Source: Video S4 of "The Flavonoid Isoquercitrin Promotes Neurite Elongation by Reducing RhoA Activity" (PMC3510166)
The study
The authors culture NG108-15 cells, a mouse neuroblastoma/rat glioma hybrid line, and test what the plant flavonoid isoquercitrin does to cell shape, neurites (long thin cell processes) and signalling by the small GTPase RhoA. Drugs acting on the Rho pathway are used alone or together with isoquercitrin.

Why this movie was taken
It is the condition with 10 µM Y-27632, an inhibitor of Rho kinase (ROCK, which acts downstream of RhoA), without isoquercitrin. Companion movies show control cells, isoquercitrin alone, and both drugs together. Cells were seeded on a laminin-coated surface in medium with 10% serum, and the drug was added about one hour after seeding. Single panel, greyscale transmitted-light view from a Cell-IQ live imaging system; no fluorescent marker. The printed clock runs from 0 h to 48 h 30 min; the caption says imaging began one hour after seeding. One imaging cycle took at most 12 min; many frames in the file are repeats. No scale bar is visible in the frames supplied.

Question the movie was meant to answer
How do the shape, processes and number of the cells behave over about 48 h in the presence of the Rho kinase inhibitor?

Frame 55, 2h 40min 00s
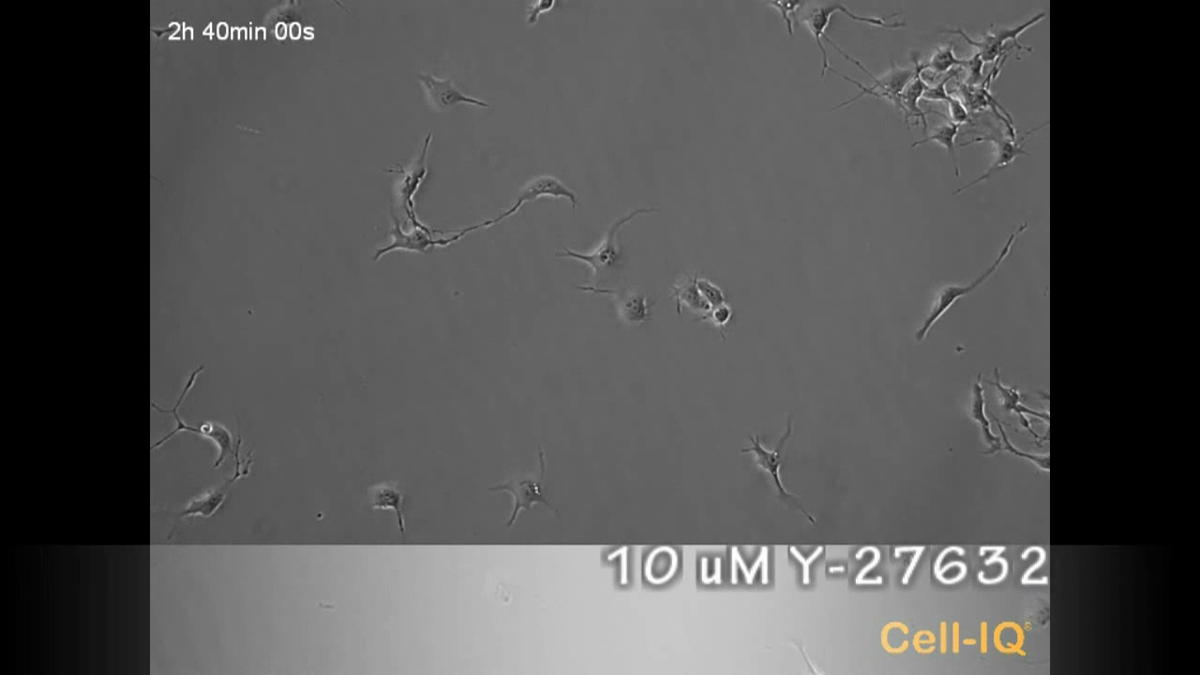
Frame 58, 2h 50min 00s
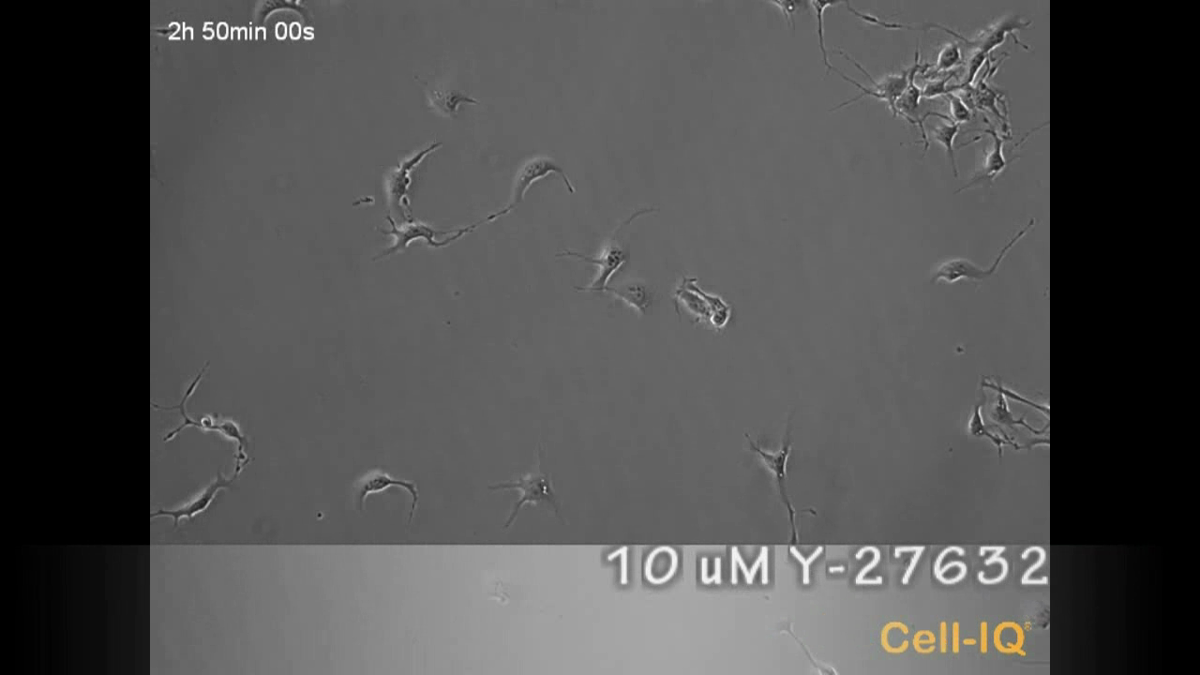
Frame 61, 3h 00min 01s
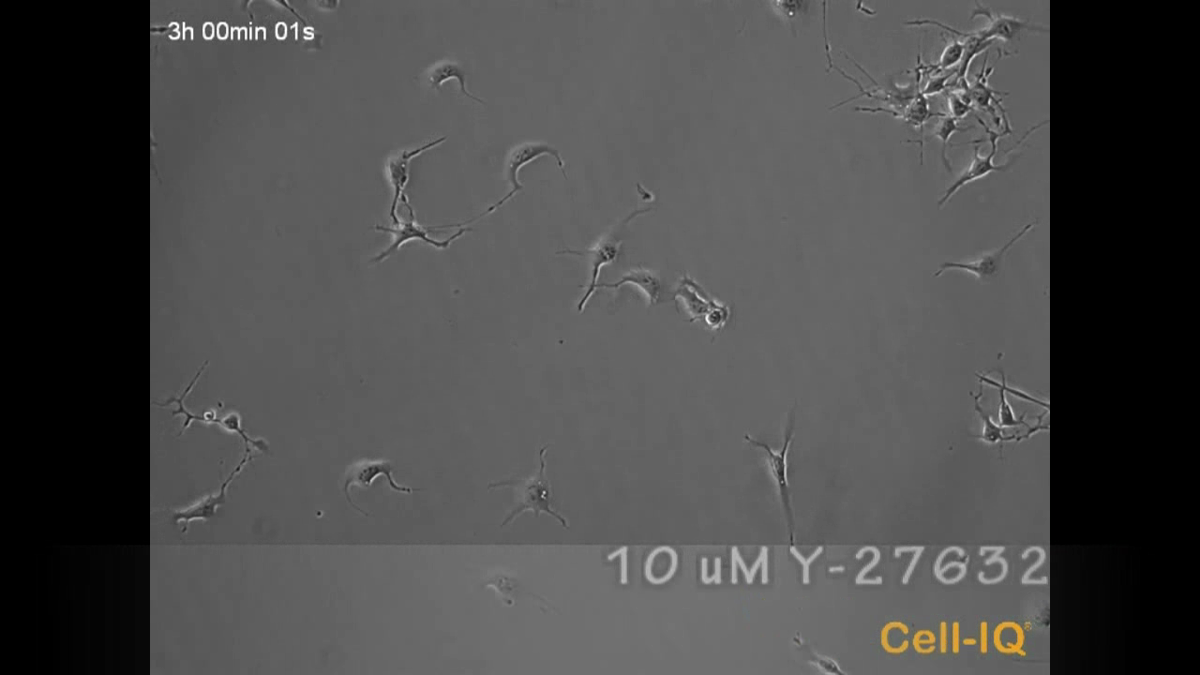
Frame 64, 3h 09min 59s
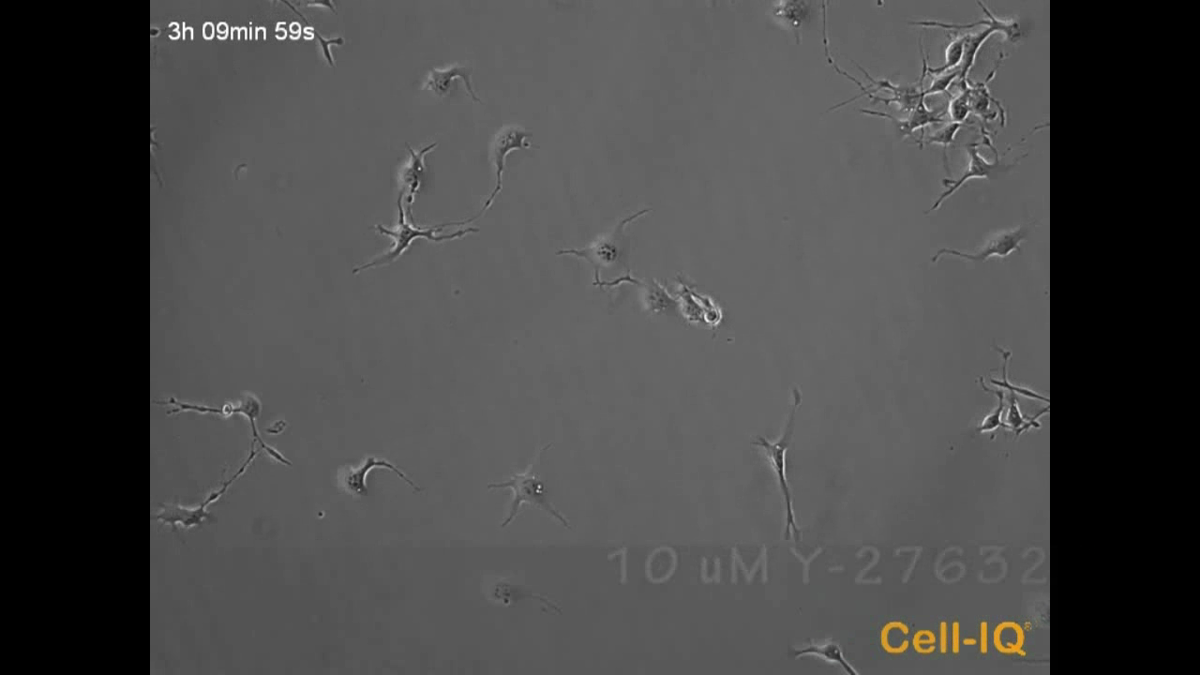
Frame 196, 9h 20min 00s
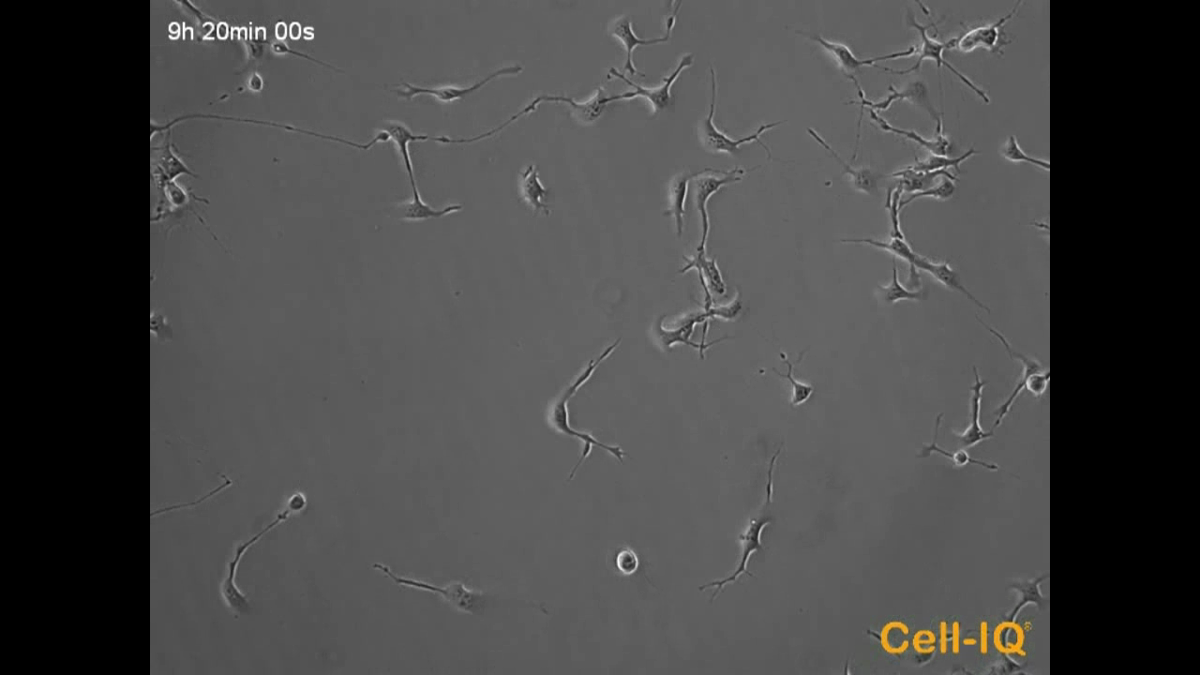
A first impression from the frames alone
A neighbour's movement may tow out the first neurite of a late, unspread cell. Seen: the cell stays round for more than 4 h. It then becomes a teardrop on a thin thread as the doublet draws away (about 5 h 40 min). The thread lengthens and carries beads (7 h 10 to 8 h 20 min), and the small body later has arms of its own on other sides. It never passes through a broad flat stage. Established: experimental pulling can start and lengthen neurites. Inference: this may be natural towing by a crawling neighbour, with the pulled link helping to trigger or polarise the cell's own outgrowth. Low ROCK-driven tension would let the thread lengthen without snapping. The order of events alone does not prove cause.

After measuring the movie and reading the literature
Late cell moves off, leaving a long thread
In the one cell examined, the thread to its neighbours lengthened mainly because the late cell itself moved away, not because the neighbours towed it, and the cell had made short processes earlier; the source paper already describes neurites drawn out by a migrating cell.

What cannot be settled comes first: there is no label, no force measurement and no cut link, and only one cell. Cause is untested.

The first reader suggested that a late, round NG108-15 cell had its first neurite towed out by a neighbouring doublet. The thread is real, but its history differs. At 2h30 the cell is briefly dark and polygonal with fine processes of its own; by 2h40 it has rounded up against the doublet while the processes remain. That is nearly two hours before the thread.

The start of the thread gives the towing idea some support. At 4h00-4h40 the doublet stretches to the left and leaves strands on the round cell; its nearest body shifts about 15 px by eye, the round cell about 13 px. These strands may be retraction fibres of the doublet.

The later lengthening does not fit. With stage jitter small, the gap between soma and doublet edge grew from about 20 to 98 px between 4h20 and 8h40. The soma moved about 92 px away along that axis, and the doublet edge ended 13 px nearer. A transient 16 px edge retreat at 6h10 was soon reversed. The thread was nearly straight at 5h50-6h30 and again at moments later, but bowed at 7h30-7h50 (length/chord 1.15-1.18), so steady pulling is unlikely. A second arm, seen by 5h20-5h30, lengthened from 7h50 with its tip nearly still while the soma receded, although earlier the tip itself had advanced about 8 px. The bead travelled towards the late cell as the link faded.

A towing link is not required for sprouting: 3 of 3 lower-left cells had arms within about 10-30 min of the clock start, and 2 of 2 daughters of an isolated division grew free arms within 20-30 min, though joined to each other. These are not matched late spreaders, so an effect in this cell is not ruled out.

The best account is a trailing process left by the departing cell, perhaps begun on the doublet's fibres. The source paper describes neurites pulled out of the cell as it migrates with its tail still adhered, shown in Fig 1 and Video S1 under isoquercitrin. Figs 2, 3, 4 and S3 give fixed images or population values and do not follow such links. The nearest case in vivo that I opened is retrograde axon extension in zebrafish.

Towing as stated is not supported. What remains new is slight: the anchor may have been a neighbouring cell.

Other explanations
1. Neighbour tows out the neurite as claimed: about 8%. For: the doublet stretches away at 4h00-4h40 as strands appear; straight link at 5h50-6h30. Against: no net edge retreat over 4h20-8h40, the soma moves away from the supposed puller, later bowing, processes at 2h30.
2. The link is mainly the doublet's retraction fibre or process, lengthened as the late cell leaves: about 15% as a full account, likely a partial one. For: strands continuous with the doublet at f85-101 and bead starting near it. Against: thick tapered cell-side base and apparent free end at f153, though compression may hide a faint stretch.
3. The growing link pushes the soma away: about 5%. For: bow, no clear leading edge. Against: the second arm's nearly fixed tip. Not excluded.
4. The link triggers or polarises the other arms: not shown. Processes at 2h30 precede it. 3 of 3 lower-left cells seen at the start have arms by about 10-30 min of clock with no towing link (two later touch each other). 2 of 2 daughters of an isolated division, joined only to each other, have free arms within about 20-30 min. These are not matched to a late-spreading cell, so they show that a tether is unnecessary, not that it had no effect here.
5. Drift, repeated frames, compression: excluded as the cause of lengthening.

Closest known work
PMC3510166 (source, opened): same cell line; neurite drawn by the migrating soma from an adhered tail. Differs: isoquercitrin, tail on substrate rather than beside another cell.
PMC5561127 (Breau 2017, opened by passages): zebrafish olfactory axons extend retrogradely as somata move away from axon tips attached to the brain. Differs: in vivo, soma displacement mainly passive.
PMC4532915 (listing only, not opened): its reference list includes Bray 1984 on growth under applied tension.
PMC7589331 (listing only, not opened): Y-27632 induces neurites in PC12 cells.
Left as new: only the possibility that the anchor was a neighbouring cell, in one cell, untested.

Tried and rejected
Whole-field phase correlation for drift: pinned to zero or noisy; replaced by patch matching. Link tracing before 5h30: too short, dropped. Two further start-of-movie sprouting checks (A, B): hidden by the caption banner. Control round cell in S2: identity uncertain after contacts, so not used as a matched comparison. Using only the doublet edge as 'neighbour position': rechecked against the doublet body, which showed an early retreat I had understated.

